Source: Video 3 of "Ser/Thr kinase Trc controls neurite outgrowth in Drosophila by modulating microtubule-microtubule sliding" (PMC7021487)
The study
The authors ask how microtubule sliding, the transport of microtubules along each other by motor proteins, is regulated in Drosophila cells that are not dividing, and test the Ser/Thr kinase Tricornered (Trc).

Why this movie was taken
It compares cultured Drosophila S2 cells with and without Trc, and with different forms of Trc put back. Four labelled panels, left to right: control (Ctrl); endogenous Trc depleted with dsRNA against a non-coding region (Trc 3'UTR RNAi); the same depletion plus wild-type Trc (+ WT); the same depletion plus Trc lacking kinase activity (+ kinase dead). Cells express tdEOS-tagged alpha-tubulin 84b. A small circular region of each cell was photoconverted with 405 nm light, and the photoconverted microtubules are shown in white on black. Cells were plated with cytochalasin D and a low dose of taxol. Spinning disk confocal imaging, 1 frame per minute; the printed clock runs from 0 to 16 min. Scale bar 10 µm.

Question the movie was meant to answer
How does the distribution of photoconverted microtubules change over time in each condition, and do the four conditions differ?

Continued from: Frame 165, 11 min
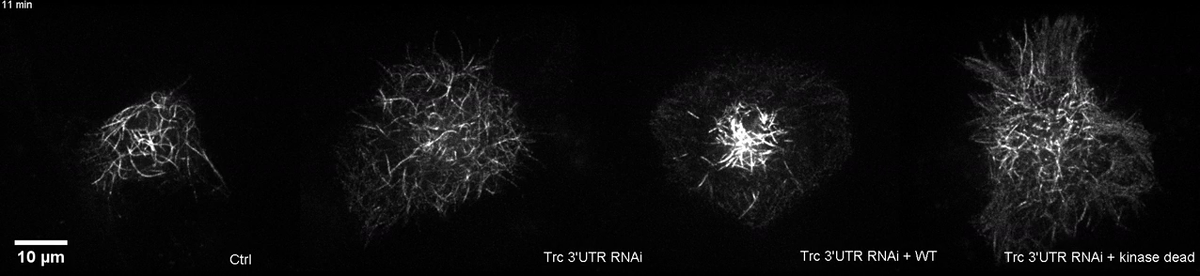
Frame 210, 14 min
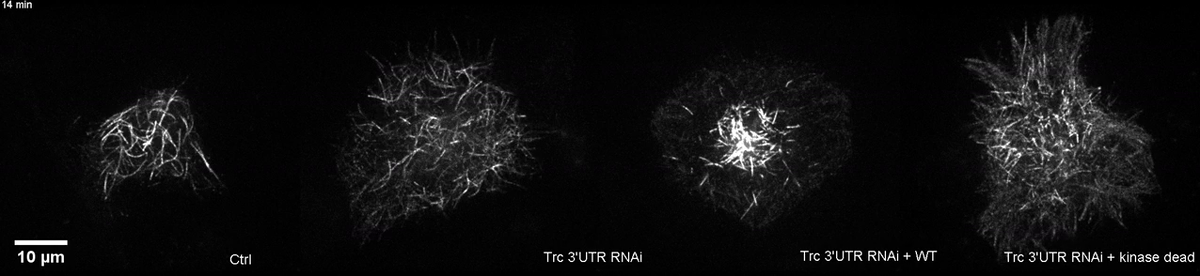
In the Trc-depleted cell, motors have broken up the long path that seemed to be drawn into line. Its core-side half comes apart within a minute and is replaced by curved and hooked filaments, so the alignment was as short-lived as the loops. Its lower-left half holds its course until 13 min, then appears about 2–3 µm farther out, mostly along its own axis, which fits sliding after a holding crosslink lets go, though the strand is only tentatively matched. Near the upper left edge another strand pushes its tip about 2 µm outward. The core keeps only about a third of its starting signal and has lost most of its enrichment over the surrounding mesh, while marked filaments still move outward.

The kinase-dead cell's core also becomes more even without much wider spread. The control's small upper ring lasts until about 13 min before opening. Its right-side strand keeps its course but grows about a third brighter, so marked polymer probably continues to collect in that process. The wild-type rescue retains its dense core, but short marked segments appear one after another in its peripheral cytoplasm, so a slow loss continues. Dispersal remains least where wild-type Trc was put back.

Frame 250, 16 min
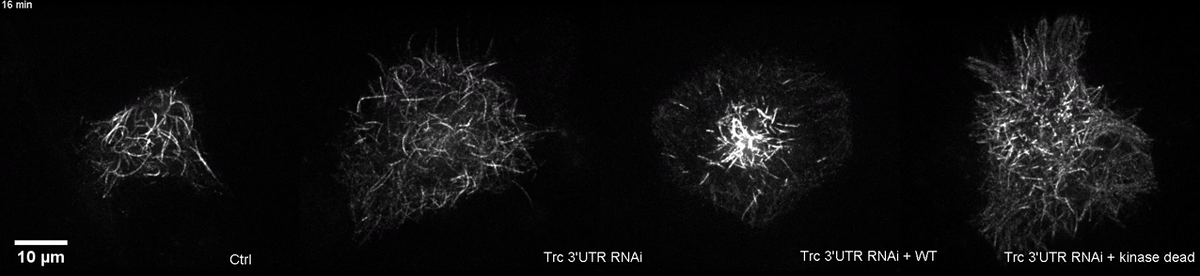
At the end of the recording, the Trc-depleted cell's motors are still reshuffling microtubules and pushing a few outward, though more slowly. A marked strand at its upper left edge advances about 2 µm by 15 min, and a minute later its end is bent sharply back along the edge, probably because the cell margin stops it. The small ring in the former core is lost by 15 min, and by 16 min a longer arc, about 5–6 µm, lies near where a short hook had been. A bright crossing to the lower right and short filaments at the lower left hardly move in that last minute, so crosslinking or opposing forces still vary locally.

The kinase-dead cell likewise ends with marked filaments scattered and almost no core left. The control's microtubules still bend and shift, and its core retains only about half its starting signal. The wild-type rescue's rim rearranges around a bright core that keeps about three-quarters, with scattered short filaments beyond it.

Dispersal is therefore graded: greatest in the depleted and kinase-dead cells, intermediate in the control, least with wild-type Trc, in one cell each. Active Trc probably restrains productive sliding without abolishing motor force, perhaps through Pavarotti, though this movie cannot identify the target.

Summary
Interphase S2 cells use motors, mainly kinesin-1 in earlier work (PMC4739764), to slide microtubules along one another; Pavarotti is a proposed brake (PMC4838857). Here Trc lacking kinase activity fails to hold marked microtubules in place. All four cells start with a compact patch, 7–10 µm across at half brightness. Within 1 min the depleted and kinase-dead cells lose about a fifth of their core signal, and by 8 min about half. Bright filaments keep travelling outward: in the depleted cell the radius holding 90% of them grows from about 5 µm to 7.5 µm at 4 min and 13.5 µm at 16 min; in the kinase-dead cell it levels off near 12 µm by about 13 min. The control moves more slowly, coiling into loops that can last several minutes, and feeds a marked strand into one process; it keeps about half its core signal at 16 min. The wild-type rescue keeps about three-quarters, although its saturated core may hide some loss and short filaments slowly collect beyond it. Low taxol makes transport the likeliest cause, but tubulin exchange may add faint filaments.

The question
The movie answers this partly. Redistribution is fast and wide in the depleted and kinase-dead cells, slower and intermediate in the control, and least in the wild-type rescue. The 0, 4 and 16 min frames show this best. The clearest contrast is between the two rescues: one core persists, the other disperses, suggesting that Trc restrains sliding through its kinase activity. The control comparison is weaker, because its marked array may already fill much of a smaller cell. Cells vary: in the study's companion movies, other control cells keep denser centres than this one, and another Trc-depleted cell disperses much less. Each condition here is one cell, the kinase-dead and wild-type cells carry faint peripheral signal from the start, and expression levels are not shown. This movie cannot identify Trc's target, but a companion movie, captioned as showing that excess Trc restrains sliding only when Pavarotti is present, points to Pavarotti.

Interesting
1. The core empties fastest in the first minutes, yet outward spread continues for most of the recording in the depleted cell and slows earlier in the kinase-dead cell. Mixed-polarity tracks may turn much transport into mixing, and the cell edge may limit it; one strand in the depleted cell advances and then bends at the margin. The slowing is fairly certain, its cause is not. Filament tracking with an EB1 polarity marker and a membrane label could separate these.

2. In the depleted and kinase-dead cells many hairpins and loops vanish or change within a minute, whereas a small ring in the control lasts about five minutes. Pushed filaments probably buckle against crosslinks that hold longer when Trc is active. I am moderately confident about the buckling and less so about the difference, since focus changes could mimic some events and there is one cell each. Faster volumetric imaging, laser cutting and acute kinesin-1 or Pavarotti depletion would test it.

3. The wild-type rescue retains its core better than the control, and some peripheral filaments hardly move from 9 min. Excess Trc might strengthen crosslinking or inhibit motors, but cell variation is equally plausible, so confidence is low: in a companion movie, a Trc-overexpressing cell holds its core no better than its control. Measuring dispersal against Trc level in many cells, with and without Pavarotti, would test this.

